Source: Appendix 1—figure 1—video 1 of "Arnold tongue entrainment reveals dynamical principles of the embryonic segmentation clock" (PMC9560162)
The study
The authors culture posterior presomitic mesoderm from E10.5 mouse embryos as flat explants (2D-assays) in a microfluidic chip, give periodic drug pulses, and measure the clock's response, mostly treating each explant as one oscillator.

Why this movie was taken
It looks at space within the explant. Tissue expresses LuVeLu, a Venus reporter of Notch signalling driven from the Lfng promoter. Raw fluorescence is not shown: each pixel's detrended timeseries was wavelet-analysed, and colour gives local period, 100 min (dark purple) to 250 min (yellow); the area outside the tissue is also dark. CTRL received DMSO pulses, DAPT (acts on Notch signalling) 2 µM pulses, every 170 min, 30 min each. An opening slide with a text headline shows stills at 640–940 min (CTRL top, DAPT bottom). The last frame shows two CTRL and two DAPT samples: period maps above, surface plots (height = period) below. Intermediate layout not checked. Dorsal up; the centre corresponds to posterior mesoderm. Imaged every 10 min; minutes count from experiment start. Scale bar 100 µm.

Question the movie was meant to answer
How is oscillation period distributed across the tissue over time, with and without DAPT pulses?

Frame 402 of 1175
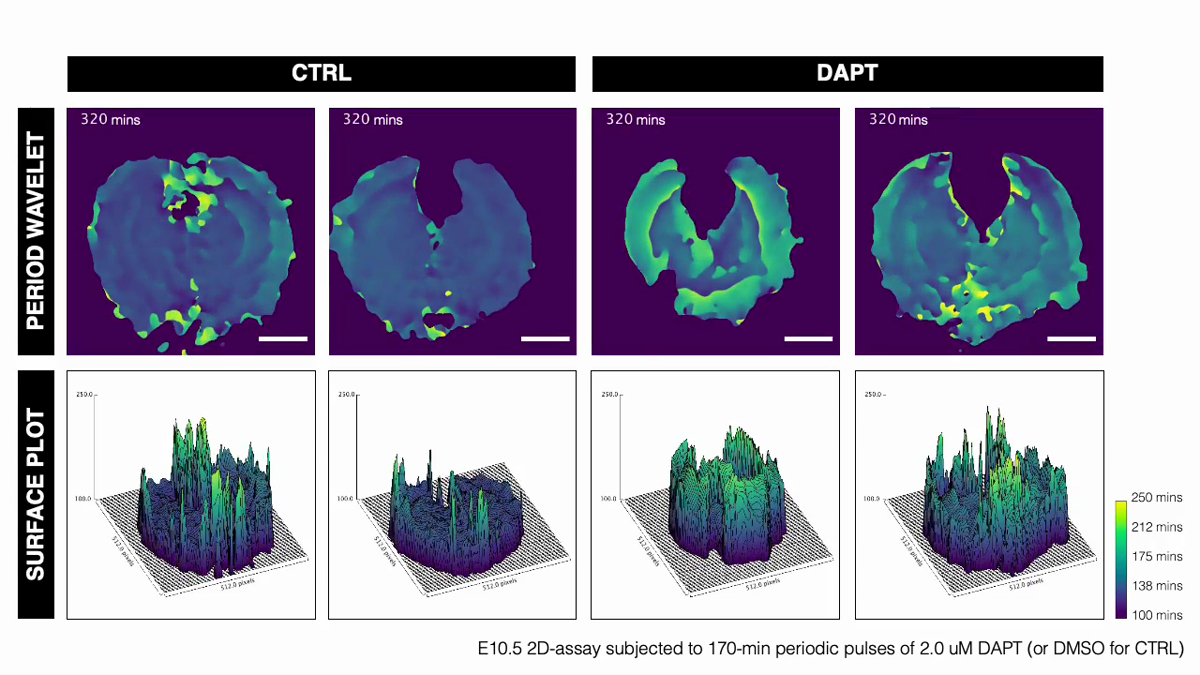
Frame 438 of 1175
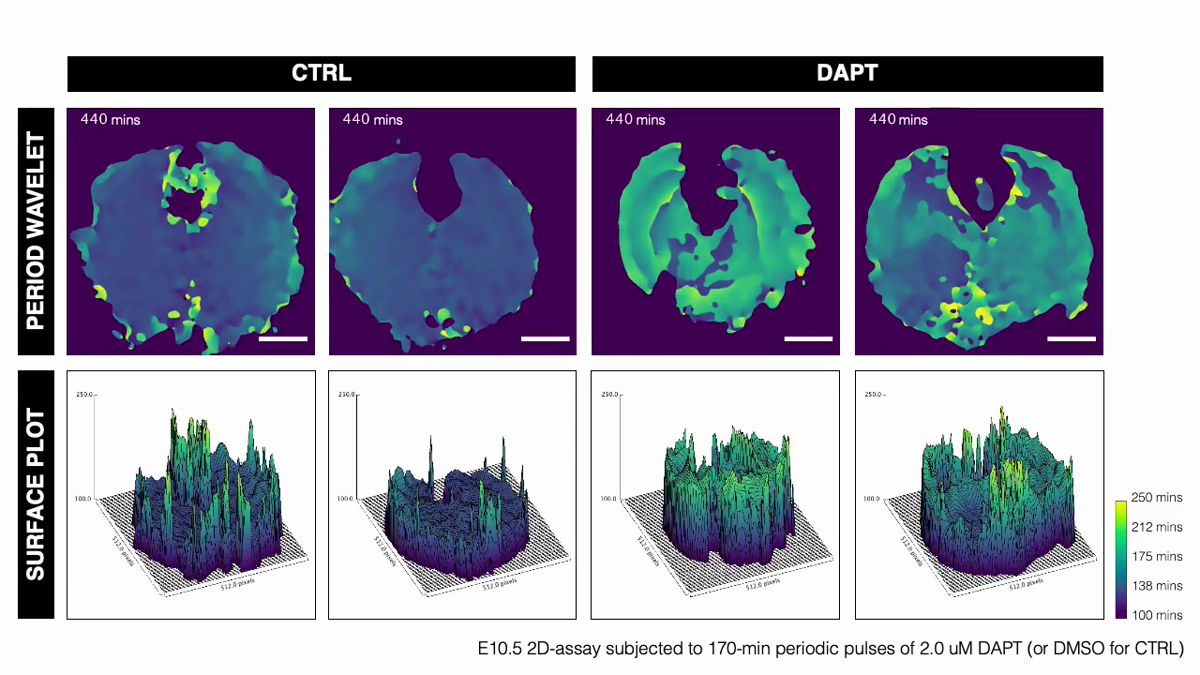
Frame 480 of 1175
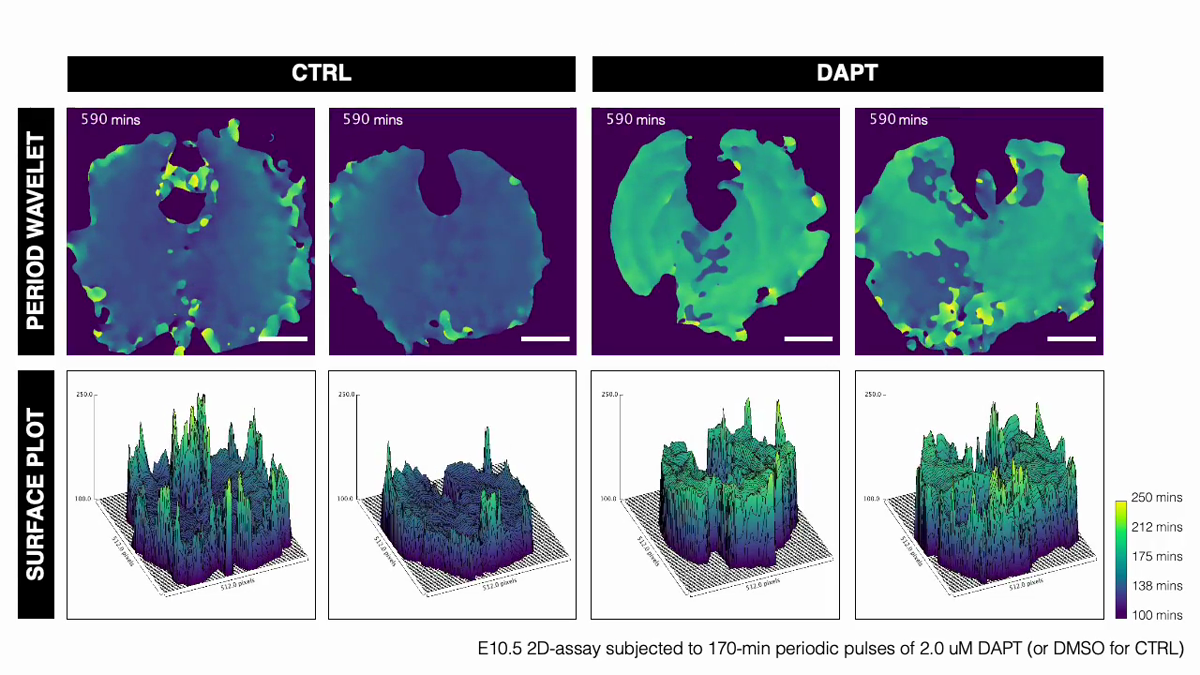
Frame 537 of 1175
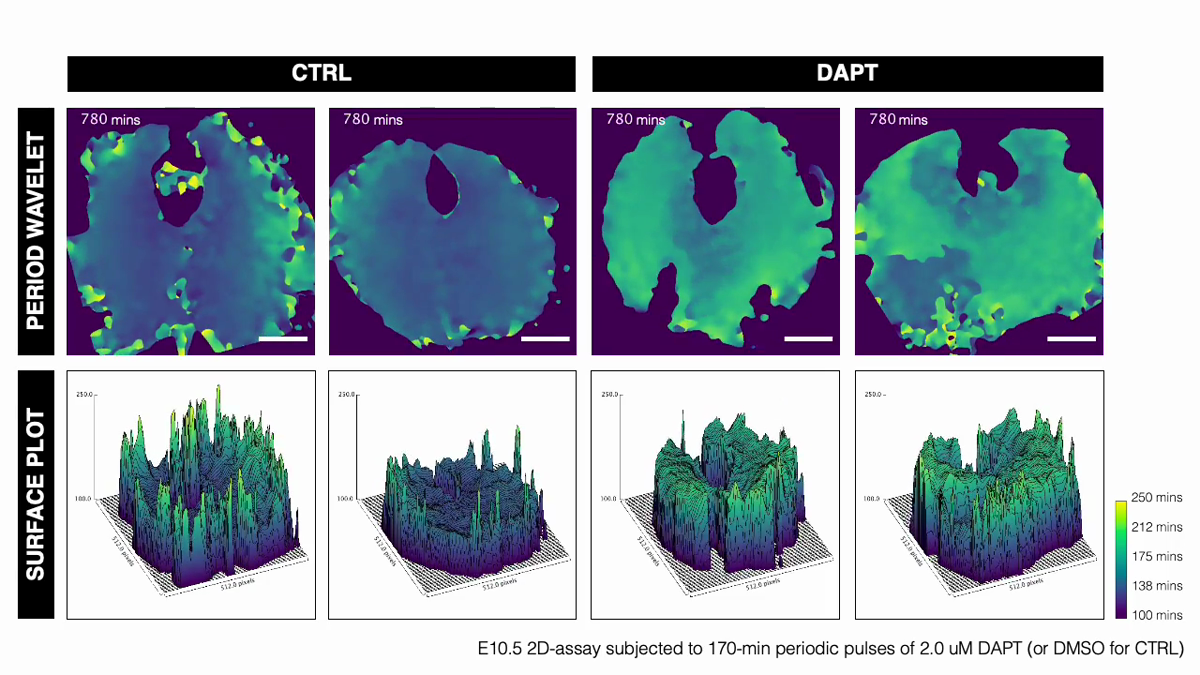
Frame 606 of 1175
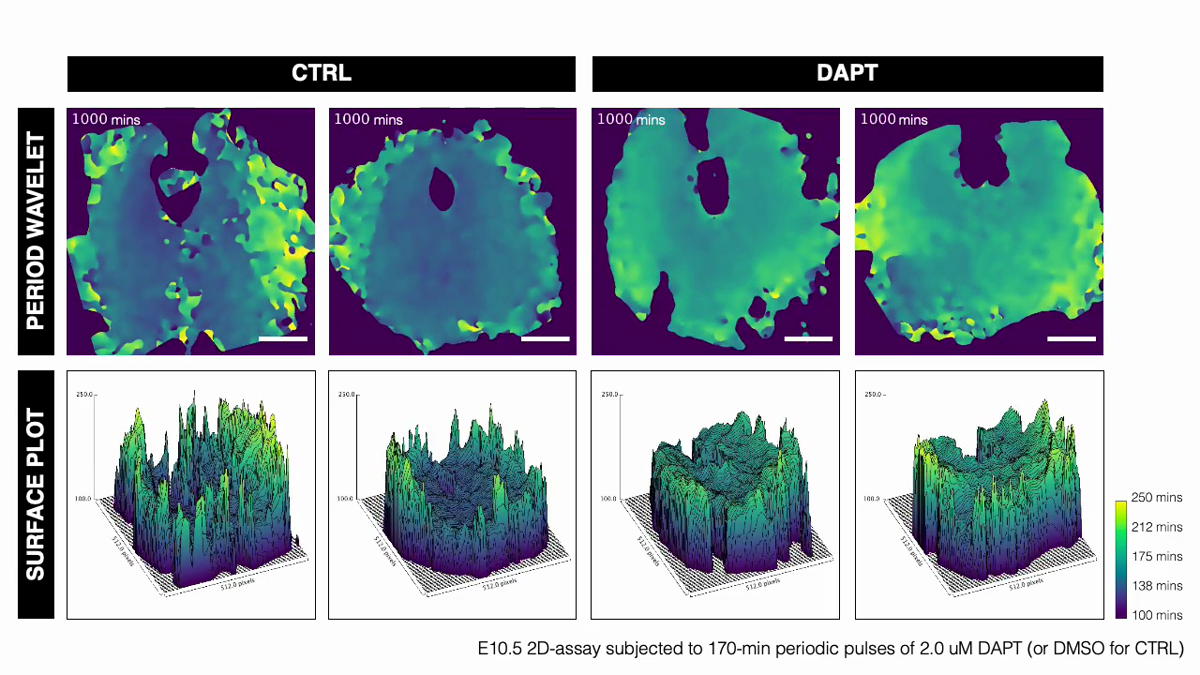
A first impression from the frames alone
A sharply bordered patch keeps a control-like period inside pulsed tissue for hours, then merges gradually. Seen: from about 330 min a patch stays near 130-140 min while cells around it slow to 175-195 min. Its border turns from gradual to abrupt by about 520-590 min, then fades slowly until about 1000 min. The other lobe, under the same pulses, has no matching large patch, so radial position alone does not explain it. Inference: these cells may have met the first pulses at a clock phase where DAPT shifts them little, and so drifted relative to the drive before being captured. By arithmetic, rhythms of about 135 and 170 min realign only every roughly 650 min, so such a lag could last for hours. Alternatives are a local region exposed to less drug, weak Notch coupling, a different cell identity, or the wavelet ridge choosing one of two coexisting rhythms.

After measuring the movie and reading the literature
One tissue, one drug rhythm, two cycle counts
In one explant of mouse segment-forming tissue given drug pulses every 170 minutes, a patch of cells made three clock peaks while the matching region on the other side made two, and both then peaked together again, so the odd patch on the period map is a real one-cycle difference whose cause is not tested.

What is untested comes first: nothing available shifts the pulse onset, maps drug access or marks cell identity, so the cause is inferred. The raw finding rests on one explant, 1 of 2 examined under 170-min DAPT pulses.

The patch the reader saw is there. Decoded colours give 137-146 min inside from 200 to 700 min, while tissue outside slows to about 190 min. A period map alone cannot separate biology from a wavelet choice, but the DAPT explant in Figure 2-video 1 is the same tissue, mirrored and rotated. A new wavelet analysis of that LuVeLu signal recreates the patch and the pockets beside the notch (agreement is weaker with longer detrending).

The raw oscillations show a real difference. Patch and opposite lobe peak nearly together at about 300-320 and 440-460 min. The patch then peaks at 590, 720 and 870 min, the lobe only at 640 and 830, and both at 1030. Three peaks occur in 99% of sampled patch pixels; two in 91% of mirror-lobe pixels. A space-time plot shows one stripe forking into two. The extra cycle also covers 21% of pixels outside the drawn patch, so the map under-draws it. Spectra are not evenly split between two rhythms.

Why there? Patch cells were about 10 min early before the second pulse and 23 min early before the third (AUC 0.96 at that peak). Phase gained between pulses 2 and 6 falls into two groups one cycle apart. I infer that the pulses straddled an unstable phase: cells behind were delayed, cells ahead ran on round. That supports the reader's idea that phase decides the response.

Several measurements speak against a clean version. Phase at the first pulse does not predict. The patch hardly responded between pulses 2 and 3, at a phase where the paper's curve suggests delay, which fits weaker drug response as well. Later phase maps do not contract, coherence falls at pulse 6, and outside tissue is still shifting, so both groups match in phase at pulse 6 without proof of stable locking. I put the phase account at 60% and weaker drug response at 20%.

Three other movies of independent explants, and the control beside the raw recording, show no such region. The second DAPT explant in this movie has sharp pockets without raw data.

The passages and figures I opened do not report it; several figures using 170-min DAPT explants could not be opened within the limit. The kind of behaviour is known from oscillator theory; I found no report in segmentation clock tissue in a limited search. Next test: shift pulse onset by 20-30 min, which should move or abolish the patch if phase decides.

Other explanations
1. Less drug reaching the patch, or a weaker response there: about 20%, raised after recheck. For: patch intervals are 130-150 min from the peak at 300 to that at 870 min, and its phase gain from pulse 2 to 3 is free-running. Against: the lead exists before pulse 2 (but after pulse 1), the last intervals lengthen to 150-160 min, and separate early pockets beside the notch also gain the cycle. Not excluded.
2. Intrinsically faster or different cells: about 12%. Against: peak 1 to peak 2 is about 145 v 146 min. For: trough 1 to trough 2 is 144 v 150 min. May act together with the leading explanation.
3. Wavelet ridge choosing between two rhythms, as sole cause: about 5%. Raw peak numbers differ and spectra are not evenly two peaked. Ridge choice and wavelet width probably sharpen the border and stretch the fade: raw peaks realign by 860-870 min, the map only by about 1000 min (inference).
4. Drift, focus, bleaching or display: about 3%. The extra peak is in undetrended means beside tissue that lacks it in the same frames. The raw panel is colour-mapped, compressed and about 1% saturated.
5. The reader's free drift with a 650-min realignment: partly right. The patch does run at near its own period, but the split resolves between about 440 and 870 min because neighbours are slowed at the same time.

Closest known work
PMC9560162 (the source paper, and the only one opened): whole explants entrain along different phase paths and the phase response curve is given. Same tissue and drive, but one oscillator per explant. Left as new: regions of one explant differing by one cycle, with a phase dislocation between them.
Seen only as search-result openings, not opened: PMC7984840 (zebrafish local resynchronisation after removing a Notch inhibitor; no periodic drive), PMC4752819 (randomised mouse cells self-organise into wave foci; no drive), PMC9010850 (review: entrainment can increase or reduce heterogeneity). Re-entrainment by opposite routes is known from circadian theory by general knowledge; no paper on it was opened. Juul et al. 2018, cited by the source paper, was not found.

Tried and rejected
Rejected: ridge switching as sole cause (raw peaks and spectra); a pure detrending effect (undetrended means, two cut-offs); phase at pulse 1 as predictor; the patch as a general feature of pulsed or control tissue. Not rejected: lower drug access or response, or a faster population. A first threshold left one group empty and crashed the script; it was reset in the histogram gap. The noisy ventral midline was excluded from the block analysis. A first decoding ran out of memory.

